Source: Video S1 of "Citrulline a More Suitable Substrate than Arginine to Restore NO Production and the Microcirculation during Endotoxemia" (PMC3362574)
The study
The authors give mice an 18-hour intravenous infusion of endotoxin (LPS), add L-citrulline, L-arginine or L-alanine (the nitrogen-matched placebo) in the last 6 hours, and examine the small blood vessels of the gut, amino acids and nitric oxide.

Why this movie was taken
It is the control example. The male C57/Bl6 mouse received sterile saline, not LPS, with L-alanine. After the infusion it was anaesthetised and kept warm, a segment of jejunum was brought out and cut open lengthwise, and the mucosal surface with its villi was filmed live with a sidestream dark-field (SDF) imager on a stabilising stand. Single greyscale view, no fluorescent marker; in SDF imaging generally, haemoglobin absorbs the light, so vessels containing red cells look dark. The authors count perfused vessels of 1 to 50 µm diameter, and separately those of 10 µm or less. The file has 90 frames; frame interval and scale bar are not given.

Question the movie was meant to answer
What does blood flow look like in the small and larger vessels of the villi in a control animal, and how is it distributed within and between villi?

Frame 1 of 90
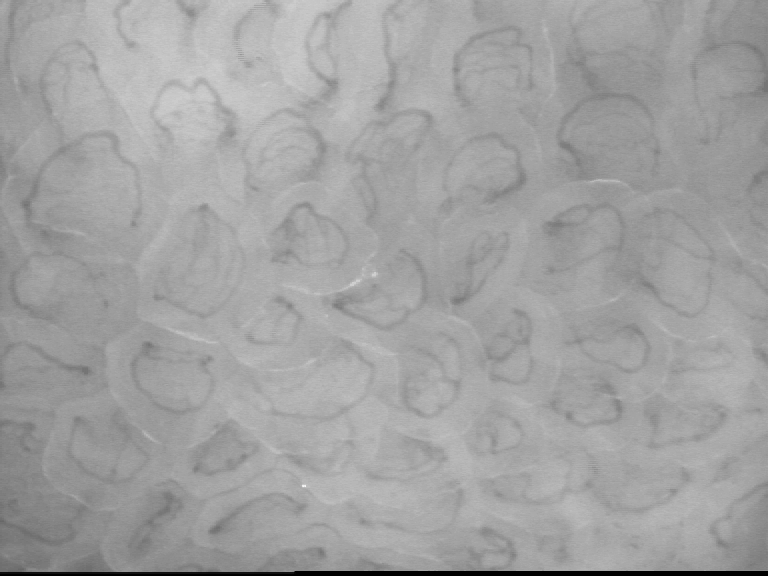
The jejunal mucosa is seen from the lumen as a crowd of villi, each wrapped in a bloodless sheet of absorptive epithelium, which shows as the pale rim around many of them, over a vascular core. In rodent villi generally, an arteriole climbs toward the tip and feeds a capillary net just beneath the epithelium, which a venule drains. This brings oxygen to the enterocytes and carries absorbed nutrients away. Endothelial nitric oxide, made from arginine that can be regenerated from citrulline, helps keep such vessels open; endotoxin can disturb this supply. This saline animal, given only L-alanine, shows the unchallenged pattern against which the amino acid treatments can be judged.

Red cells fill vessels in nearly every villus in view. Most villi carry a dark arcade that follows the margin of the core, and several have finer, fainter branches crossing inside it, probably capillaries with fewer red cells in the light path. Some arcades end in a darker spot, probably where a vessel turns down toward the villus base. Vessel detail differs between villi, but tilt and focal depth could explain much of that. A single frame shows that red cells are present, not that they move, so perfusion and flow direction remain to be established.

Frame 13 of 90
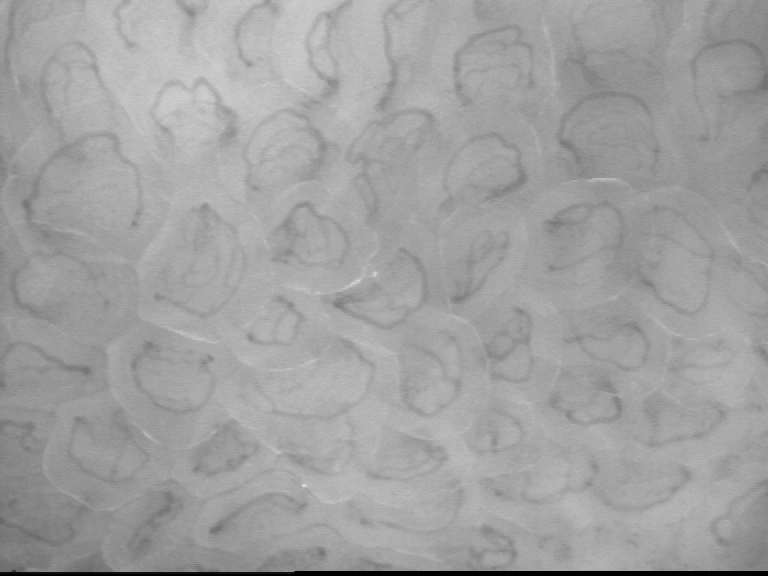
Blood is already seen moving. A villus at the edge of the field has an arcade that rises as a thin limb from a small dark foot. At frames 2 to 4 the limb is pale between the foot and the shoulder, so it holds few red cells. Dark filling then climbs it from the foot, the pale stretch passes over the crown at frames 5 and 6 and reaches the far end by about frame 7, and the arcade is dark throughout at frame 8. A plasma-rich gap replaced by red cells explains this order, with flow from the small foot over the crown to the broad dark end. The small foot is therefore the inflow, probably a branch of the villus arteriole. The vessel keeps its course and width, so it did not close. Comb-like edges on the gap fit blood moving between the two interlaced halves of a video frame.

Most other arcades stay continuously dark, which shows filling but hides motion, because many red cells overlap in the light path. The finest branches look patchy. Capillaries generally carry red cells in single file with plasma gaps, which would give such flicker, but there it is close to image noise and shows no direction. The villi hold their shape and move by less than a third of a vessel's width, so no visible contraction is squeezing the vessels.

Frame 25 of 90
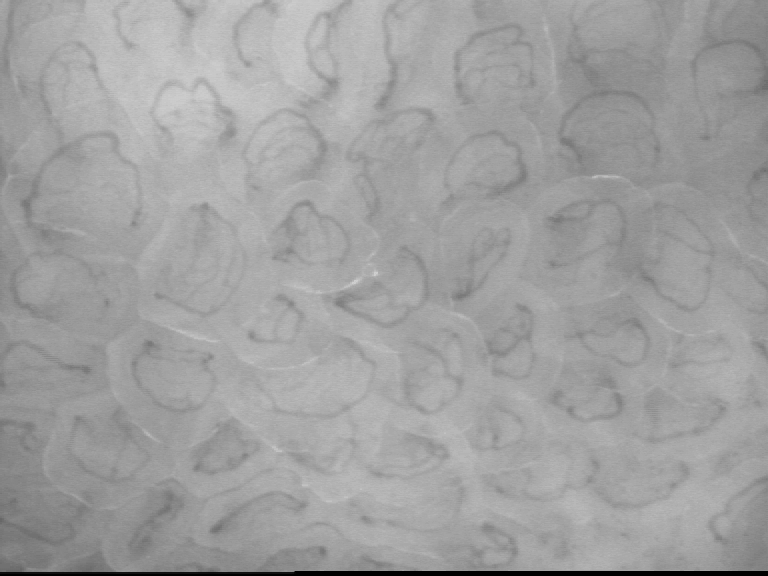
A domed villus near the edge of the field now reveals its flow direction. A pale gap appears in the thinner limb of its arcade at frames 16 and 17, crosses the crown at frames 18 and 19, runs down the opposite flank at frames 20 and 21 and reaches the thick dark foot at about frame 22. Red cells refill the vessel behind it. The gap covers roughly five vessel widths per frame and the route keeps its width, so this is a passing stretch of plasma with few red cells, not a closing vessel. Blood therefore enters by the thinner limb and leaves at the broad dark foot, probably toward a venule. The enterocytes along this margin lose nearby red cells for only a frame or two at each point.

The remaining arcades stay filled, with no sign that arterioles are shutting off some villi in favour of others. Inside the domed villi, fine branches reappear along the same curved routes beneath the arcade while their darkness varies. This fits a fixed capillary net with a changing red-cell content, which would spread exchange across the core, though direction in those branches cannot be read.

Villus movement is less than a vessel's width and greater on one side. Gut wall tone, breathing or handling of the segment could each cause it.

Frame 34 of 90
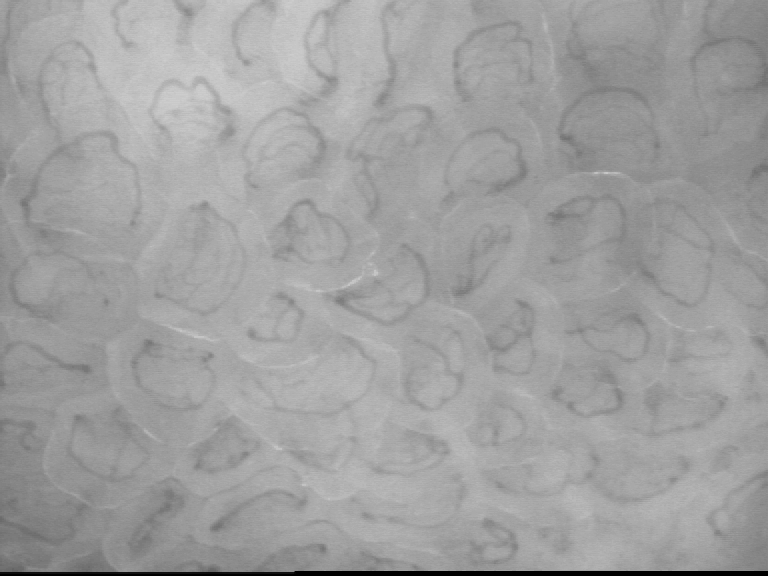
Two villi show their blood moving in this interval. In the villus whose arcade rises from a small dark foot, the limb pales and refills more than once between frames 26 and 33. Each pale stretch leaves the foot, climbs to the shoulder, crosses the crown and runs toward the broad dark end. The repeats show unsteady delivery of red cells into this arcade, with one constant direction. They probably arise upstream, where red cells and plasma divide unevenly at forks, though brief changes in arteriolar tone could also contribute.

In a second villus, with a U-shaped arcade, a gap leaves the limb beside two small dark spots at about frame 32, passes round the bend at frame 33 and is on the opposite limb at frame 34, heading for the larger dark knot. That knot is thus probably the draining end. Both vessels keep their width while their content changes, so neither is closing.

Most other villi keep their arcades dark, and fine core branches vary along unchanged routes without a readable direction.

Villi on one side shift gradually together by up to about one vessel width, while those opposite barely move, so the wall is probably tilting or stretching a little. This does not visibly compress the vessels. Smooth muscle tone, part of a breath or settling of the segment could cause it.

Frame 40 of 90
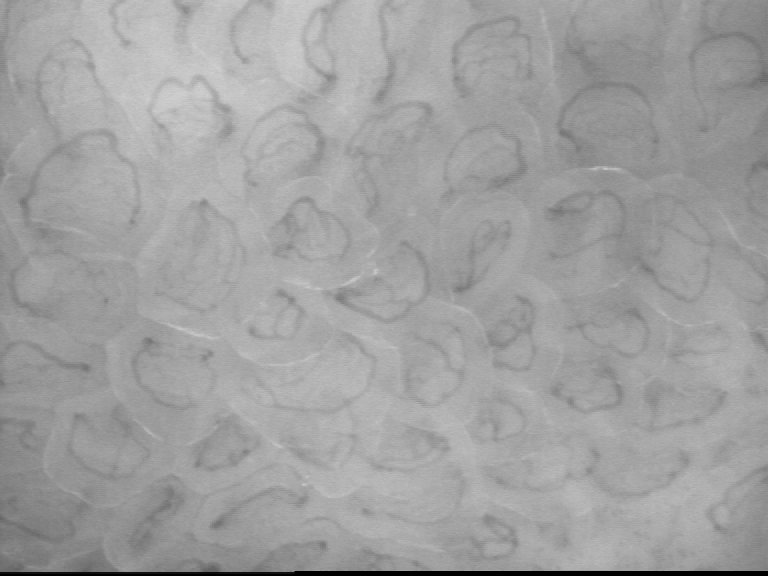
Short gaps in the red-cell column keep travelling through otherwise filled arcades. In the villus with the U-shaped arcade, one gap finishes its passage toward the larger dark knot at frames 35 and 36. Another enters from the opposite limb at frames 39 and 40, following the same route. In the villus with the thin rising limb, the limb refills from its small foot at frames 36 and 37 while the pale stretch crosses the crown and leaves toward the broad dark end by about frame 39. Repeated passages in the same direction identify the inflow and outflow ends of each loop, and show that the paling is moving plasma-rich blood rather than vessels shutting.

Differences between villi persist. Villi with one broad arcade keep it, and the compact ones with two joined loops keep both loops and their linking vessel. These lasting patterns probably reflect each villus's vascular layout and its tilt toward the imager, not blood being switched between villi. Joined loops could give red cells alternative routes, but no choice of route is visible. In the twin-looped villi the linking vessel stays traceable; its small changes in darkness could be red-cell content or focus.

The villi on the mobile side shift again by less than a vessel's width without visible compression.

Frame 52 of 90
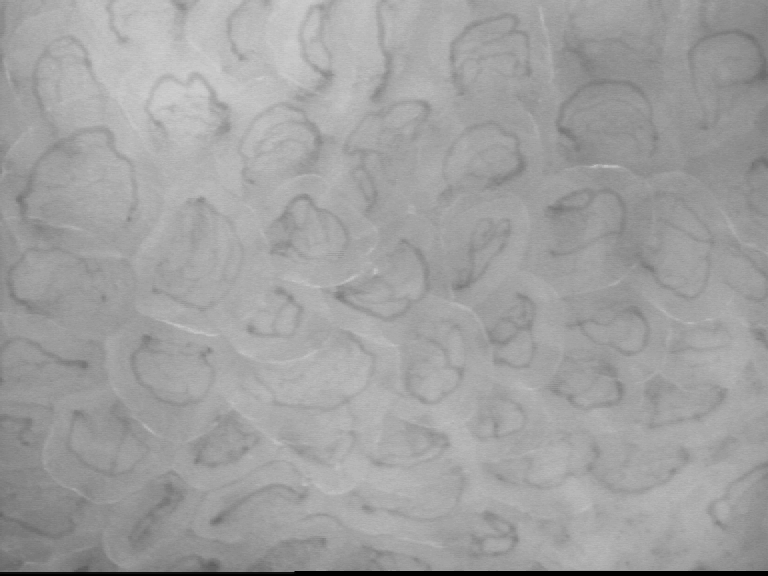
The broad, domed villus near the middle shows both its internal layout and the direction of its supply. Several fine branches run lengthwise through its core and draw together toward a persistent dark spot at one end. Between frames 40 and 47 its margin carries a series of short pale gaps. The small spot at the opposite end fades first, the gaps then run along the lower margin and up the long flank, and they reach the converging dark spot last. Blood therefore enters at the small spot and leaves where the branches converge, so that dark spot is probably the draining venule turning out of the focal plane. The vessel stays in place as its contents break up and refill, so red-cell supply fluctuates without lasting closure.

In the villus with the U-shaped arcade, the second gap passes round the bend and reaches the larger dark knot by about frame 44, in the same direction as the first.

The nested branches beneath other arcades fade and sharpen along fixed paths. Varying red-cell content probably contributes, but focus could too, and direction cannot be read in them. Most villi, now including many on the steadier side, shift by less than a vessel's width with the gut wall, without visible compression of their vessels.

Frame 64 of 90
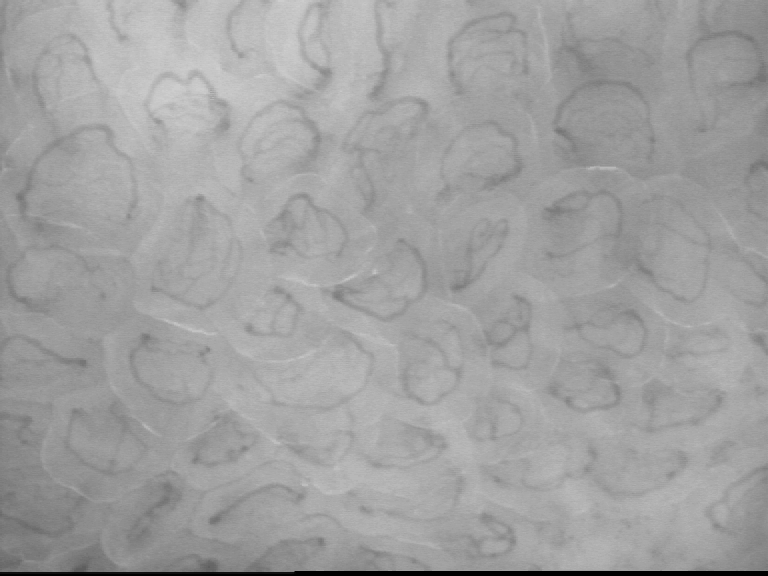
A villus near the edge of the field shows the clearest interruption so far. From frame 56 its arcade pales along the upper limb and crown, and most of its curve is faint at frames 57 to 59 while the upper limb refills behind. The pale stretch runs down the outer flank and reaches the broad dark foot at about frames 61 and 62, and the whole arcade is dark at frame 63. A long plasma-rich stretch passed through and red cells followed it, so the route stayed open. Neighbouring vessels kept their contrast, which argues against defocus.

A shorter gap travels through the broad oval villus. It is on the flank at frame 56, round the bend at frame 57 and at the dark foot by frame 59. Both move at roughly five vessel widths per frame, toward the broader, darker end of the arcade, which is probably the venous outflow. These separate timings show that red-cell delivery fluctuates villus by villus rather than across the whole mucosa at once.

The loop-bearing villus beside it keeps both its arcade and the thin limb across its core traceable, including now.

The gut wall begins to recoil: the more mobile side moves back by about half a vessel's width, while the other side continues slightly in the earlier direction. The vessels are not visibly compressed.

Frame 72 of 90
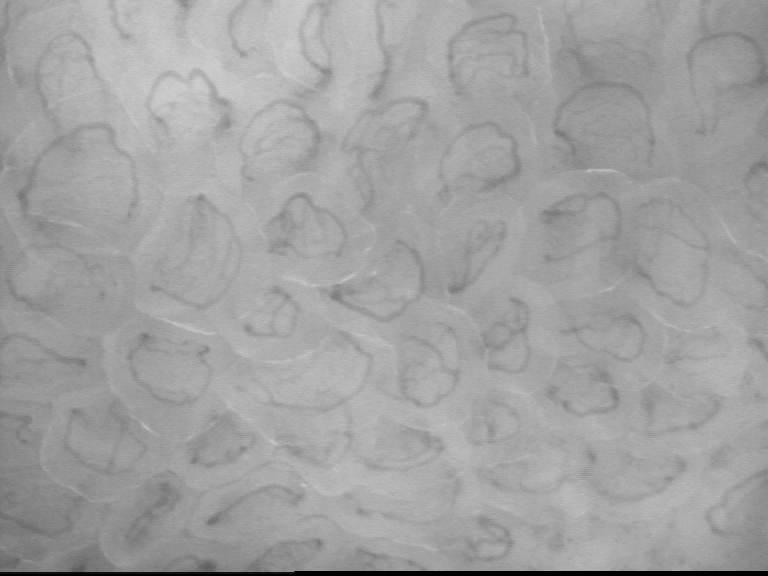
The loop-bearing villus now shows which way its blood runs. At frames 67 and 68 the outer part of the thin limb nearly vanishes, beginning beside its small end spot, while the arcade beyond is still dark. The pale stretch then moves through the flank at frame 68, over the crown at frame 69 and into the small loop at its dark end by frame 70, as the limb fills again behind it. Blood thus enters by the thin limb and leaves through the loop, so the limb is a feeding route here. Its loss of contrast was a passing plasma-rich gap, not closure or refocusing.

A large elongated villus near the middle does the same at almost the same time. Its foot pales at frames 66 and 67, the gap runs along the lower margin to the flank at frame 68, and it leaves at the far end by about frame 70. Both arcades look unchanged in width afterwards. Shared timing could reflect a common upstream event, but two cases could also coincide.

The broad oval villus keeps its thin cross-core branch. No other arcade shows lasting emptying, so there is no sign of blood being diverted between villi. The mobile side recoils a little further, by less than a vessel's width, and the other side also moves slightly, so the wall is probably still settling.

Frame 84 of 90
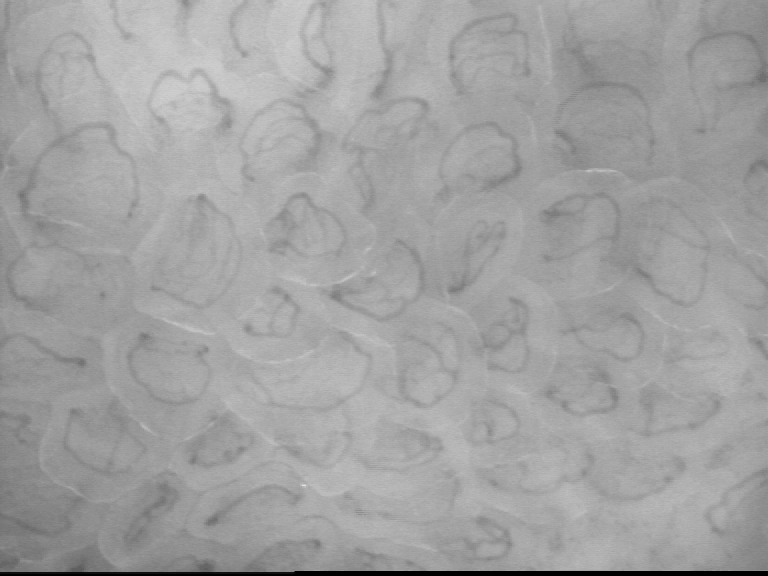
The domed villus near the edge of the field is carrying a plasma-rich gap along its arcade, and the pale flank at frame 84 is one point on that journey. The gap is in the thinner limb at frames 80 and 81, on the shoulder and crown at frames 82 and 83, and on the opposite flank at frames 83 and 84, approaching the thick dark foot. Red cells have already refilled the limb and crown behind it. The gap follows the same direction as the earlier passage in this villus, at a similar speed of roughly five to six vessel widths per frame. Blood therefore keeps entering by the thinner limb and leaving at the dark foot, probably a venule. The comb-like texture along the pale stretch fits its movement between the two interlaced halves of each video frame, so it supports flow rather than an artefact. Vessel width does not change with the paling, so this is a gap in the red-cell column and not an arteriole closing.

The thin limb of the loop-bearing villus and the linked loops of the twin-looped villus stay traceable, and no other arcade shows lasting emptying. The control pattern is thus broad filling between villi, with brief moving gaps within single arcades and patchier filling in the finest branches. The gut wall is nearly still.

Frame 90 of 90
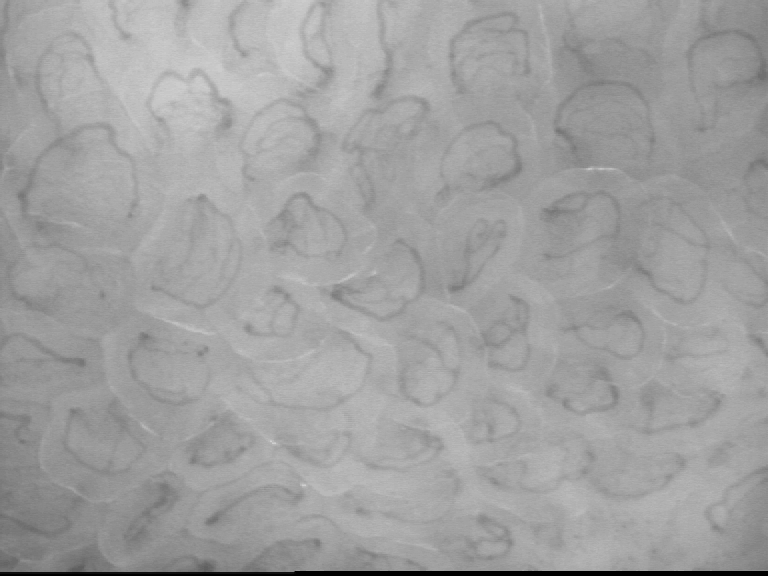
The gap in the domed villus reaches the thick dark foot at frame 85 and is gone at frame 86, so its arcade again runs dark from one foot to the other. Red cells advanced behind the gap along the whole route, which gives the flow direction directly: in by the thinner limb, over the crown and out at the dark foot. The vessel was open throughout.

The villus near the opposite edge, which emptied and refilled earlier, now passes another pale stretch. Its upper limb fades at frame 88 and the crown at frame 89. By frame 90 the upper limb and crown have darkened again while the outer flank looks paler. The direction is the same as before, and the stretch is still in transit when the movie ends. Repeated gaps in one arcade suggest that its feeding vessel receives red cells unevenly; a brief change in arteriolar tone upstream is possible but not seen.

The cross-core limb and the linked loops of the twin-looped villus remain traceable. Red cells end the movie broadly distributed between villi and along both marginal and core routes, without sustained emptying. This fits a well-supplied control mucosa with moving blood. It does not measure nitric oxide or arteriolar tone, and flow in the finest branches is still inferred from flicker.

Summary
Each villus supports its absorptive epithelium with a core of small vessels. In adult rodents generally, an arteriole climbs to the tip and feeds marginal vessels that give off a capillary net, drained by venules (rat, PMC11476829). Endothelial nitric oxide helps set the tone of the feeding vessels.

In this control animal, red cells filled marginal arcades in most villi from frame 1 to frame 90. Short pale gaps, probably plasma with few red cells, travelled along the arcades and were followed by returning red cells. A domed villus passed one at frames 16 to 22 and another at 80 to 85, in the same direction. Similar passages crossed a thin-limbed villus (frames 2 to 7 and 26 to 39), a U-shaped arcade (32 to 36 and 39 to 44), the broad domed villus (40 to 47), an edge villus (56 to 62, again from 88), the broad oval villus (56 to 59), and the loop-bearing villus and a large elongated one (66 to 70). The vessels kept their routes and visible width, so none closed lastingly.

The gut wall drifted until about frame 52, by up to about three vessel widths on the more mobile side, then partly recoiled. The other side moved less and later. Vessels were not visibly compressed.

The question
The movie answers most of it. In the larger vessels, flow is brisk and one-way within each arcade where it could be followed: gaps advanced at roughly five vessel widths per frame, and no reversal was seen. Eight villi showed direction. In seven of these, blood ran toward the darker end of the arcade, probably the venous outflow. Between villi, supply is broad, with nearly all holding filled arcades; gaps occur at different times in different villi. Within villi, red cells occupy the margin and finer core branches. The finest branches look patchy and flicker along fixed routes, which favours flow, but their direction was not resolved. Steadily dark arcades are filled, but their flow cannot be read directly, so the perfused fraction remains unknown. Without a frame interval or scale bar, speeds are relative and vessels cannot be sorted at 10 µm.

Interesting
1. Even a control villus receives red cells unevenly. An arcade can lose much of its red-cell content for a few frames and refill while its neighbours stay dark. Uneven division of cells and plasma at upstream forks, or brief arteriolar changes, could cause this. I am confident of the moving gaps, less so of the cause. Labelled plasma and red cells, filmed at high speed together with the feeding arteriole, would test it.

2. Flow direction identifies the ends of a villus loop. In the loop-bearing villus the thin cross-core limb feeds the arcade, and in the broad domed villus fine branches converge on the outflow. Confidence is moderate to high for direction, and moderate for calling the dark ends venules. Vessel-type markers imaged in the same villi would test this.

3. The wall moved by up to three vessel widths and partly recoiled, while gaps in the arcades kept travelling in the same direction. Villus flow may tolerate such small movements. I am confident of the movement, but not of its cause or of unchanged speed. Recording respiration, muscle activity and red-cell velocity, before and after a muscle relaxant, would test this.

